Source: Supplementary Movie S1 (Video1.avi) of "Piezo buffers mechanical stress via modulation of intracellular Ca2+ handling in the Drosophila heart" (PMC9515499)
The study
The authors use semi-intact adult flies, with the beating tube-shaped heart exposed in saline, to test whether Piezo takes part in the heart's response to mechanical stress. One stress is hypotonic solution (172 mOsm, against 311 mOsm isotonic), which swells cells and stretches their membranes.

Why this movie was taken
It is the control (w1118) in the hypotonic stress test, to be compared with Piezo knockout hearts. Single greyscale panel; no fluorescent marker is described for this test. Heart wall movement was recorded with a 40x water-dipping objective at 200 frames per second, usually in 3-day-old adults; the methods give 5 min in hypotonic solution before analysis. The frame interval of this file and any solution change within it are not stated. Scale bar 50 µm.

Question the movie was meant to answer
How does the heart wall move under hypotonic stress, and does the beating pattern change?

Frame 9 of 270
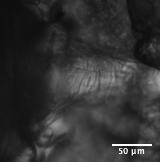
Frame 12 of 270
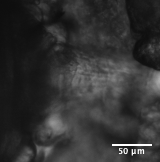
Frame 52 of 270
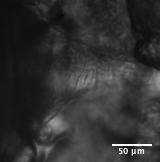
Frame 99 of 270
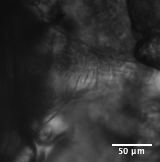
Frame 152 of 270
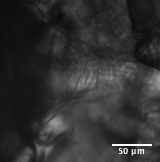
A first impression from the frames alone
One beat has the jump and bulge but no narrowed state afterwards, so displacement and narrowing can separate. Seen: the stroke after frame 115 comes on time. The far end stays about 27-29 µm instead of about 20 µm, and the middle bulges on both sides. In the kymograph through the middle, the lower edge then goes straight to a wide position (frame 123 is already wide) instead of stepping inward as after other beats. Inference: if the usual inward return were only elastic recoil from the jump, a large bulge should still be followed by it. Its absence suggests that the usual narrow state is active contraction of the middle, and that this contraction failed, was blocked, or collided with another wave here. Fluid left in the segment could explain the wide filling phase that follows. This bears on whether the return is recoil or contraction, which the earlier notes left open. An outside pull, for example from longitudinal muscle, remains possible.

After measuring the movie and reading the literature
One fly heartbeat bulges instead of squeezing
In 1 of 23 measured beats of a single fly heart, and partly in 1 more, the visible stretch of the tube was tugged and swelled but did not squeeze below its resting width, and the next beat squeezed normally; why it failed was not measured.

The cause of this event cannot be tested here: there is no calcium or voltage record, no view of the neighbouring segments, and no isotonic recording. What can be tested is the movement.

In an ordinary beat the tissue at the left is tugged, the tube shifts out of focus for two or three frames, and it reappears narrower before refilling slowly. In beat 117 the tug and a bulge happen, but the narrow state does not follow. This was 1 of 23 measured beats; beat 189, which the first reader missed, is a partial case. Frames 117-120 resemble no frame of an ordinary beat (best match 0.90-0.96, ordinary minimum 0.983), and from frame 121 the tube already looks late in filling. Four frames after onset the middle is 46.6 µm wide against 30.9±1.3 in 21 ordinary beats, and the left end 34.3 against 23.8±0.8. The right edge shows little. Focus does not explain it.

The first reader said the inward return was absent. It is not: the bulge returns, but stops at about resting width (44.6 µm before, 46.6 after). That is what a stretched, passive wall would do, and it supports the reader's idea that narrowing below rest needs active contraction, which is ordinary muscle physiology. It rests on one full event.

Most regions started in the usual order, within about 0.1 frame of earlier beats. The left attachment did not: it moved early, slightly more, and came back sooner. So the launch was not wholly normal. The next beat narrowed fully after both events, but began over-filled after only one.

Failed or weak local contraction, with a neighbour pushing fluid in, fits best (about 55%). Blocked outflow is not excluded. A changed wave or outside pull is less likely; the beat interval fell from about 12 to 10 frames around this time, yet later beats at that interval were complete, so prematurity alone does not explain it.

The paper says control hearts keep beating in synchrony. Its Figure 2 shows complete beats and plots averages, arrest and long pauses; it does not report this event. The nearest paper opened shows mutant fly hearts with conduction block, where a segment that does not beat lacks calcium peaks beside one that beats (PMC6908436). What is left as new is a brief, graded case in one presumed control heart: a modest lead, to be tested with calcium imaging along the tube.

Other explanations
1. Blocked outflow or abnormal fluid load with normal activation, about 22%. For: bulge, over-filled next beat. Against: flat width for six frames with no delayed squeeze. Not excluded; outflow is not in view.
2. Changed, colliding or reversed wave, about 10%. For: beat interval fell around beat 117 (11.7, 11.07, 10.05, 9.83 frames); the left attachment was early; the middle region's lag shifted a little across the event (-0.05±0.07 to -0.17±0.09). Against: left-to-right lag similar before and after (0.84±0.18, 0.76±0.14). Lags are below one frame, so the test is weak.
3. Outside pull from body-wall or ventral longitudinal muscle, about 8%. For: early, slightly larger attachment movement. Against: top-right tissue moved 3.8, ordinary range 3.1-4.3. It does not by itself explain a missing squeeze.
4. Refractoriness from prematurity, about 3%. Both events ended slightly short intervals (11.07 after 11.7; 10.36 after 10.89), but later beats at 9.8-10.2 frames narrowed fully.
5. Focus, splice or sampling, about 2%. No duplicates; sharp frames; about ten frames without the narrow state.

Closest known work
PMC6908436 (opened, passages) is nearest: in Mbl-knockdown, Bru-3 and stj-overexpressing fly hearts, anterior and posterior segments beat at different rates, attributed to partial conduction block; a segment that does not beat lacks calcium peaks beside one that beats. Same: a stretch that misses contraction. Differs: mutants, repeated asynchrony, calcium recorded. Left as new: one full and one partial isolated event in a presumed control heart, with the passive swelling and return to resting width measured.
PMC10130661 (opened, passages): review, conduction block in high-fat-diet fly hearts; same kind, other cause.
PMC11925464 (opened, passages): valves, beat reversal; bears on rivals, no failed narrowing in passages read.
PMC5459509, PMC3003684 (opened, passages): timing arrhythmia and pauses; no such beat in passages read.
PMC6725498 (retrograde beats): could not be opened.

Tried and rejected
Phase-correlation shifts jumped by up to ±14 px at the left attachment and were not used. Fixed-threshold widths 1-3 frames after onset fail in ordinary beats, so comparison used frame +4 onward. Wave reversal tested by subframe lags, not found, but the test is weak. Stretch speeding the next beat: intervals were already falling before beat 117 and only two events exist, so not claimed. Absolute beat rate not given; the file's frame interval is unknown. Not possible here: calcium or voltage, neighbouring segments, isotonic comparison. Count corrected from the first draft: 23 beats measured and 21 ordinary, not 24 and 22.

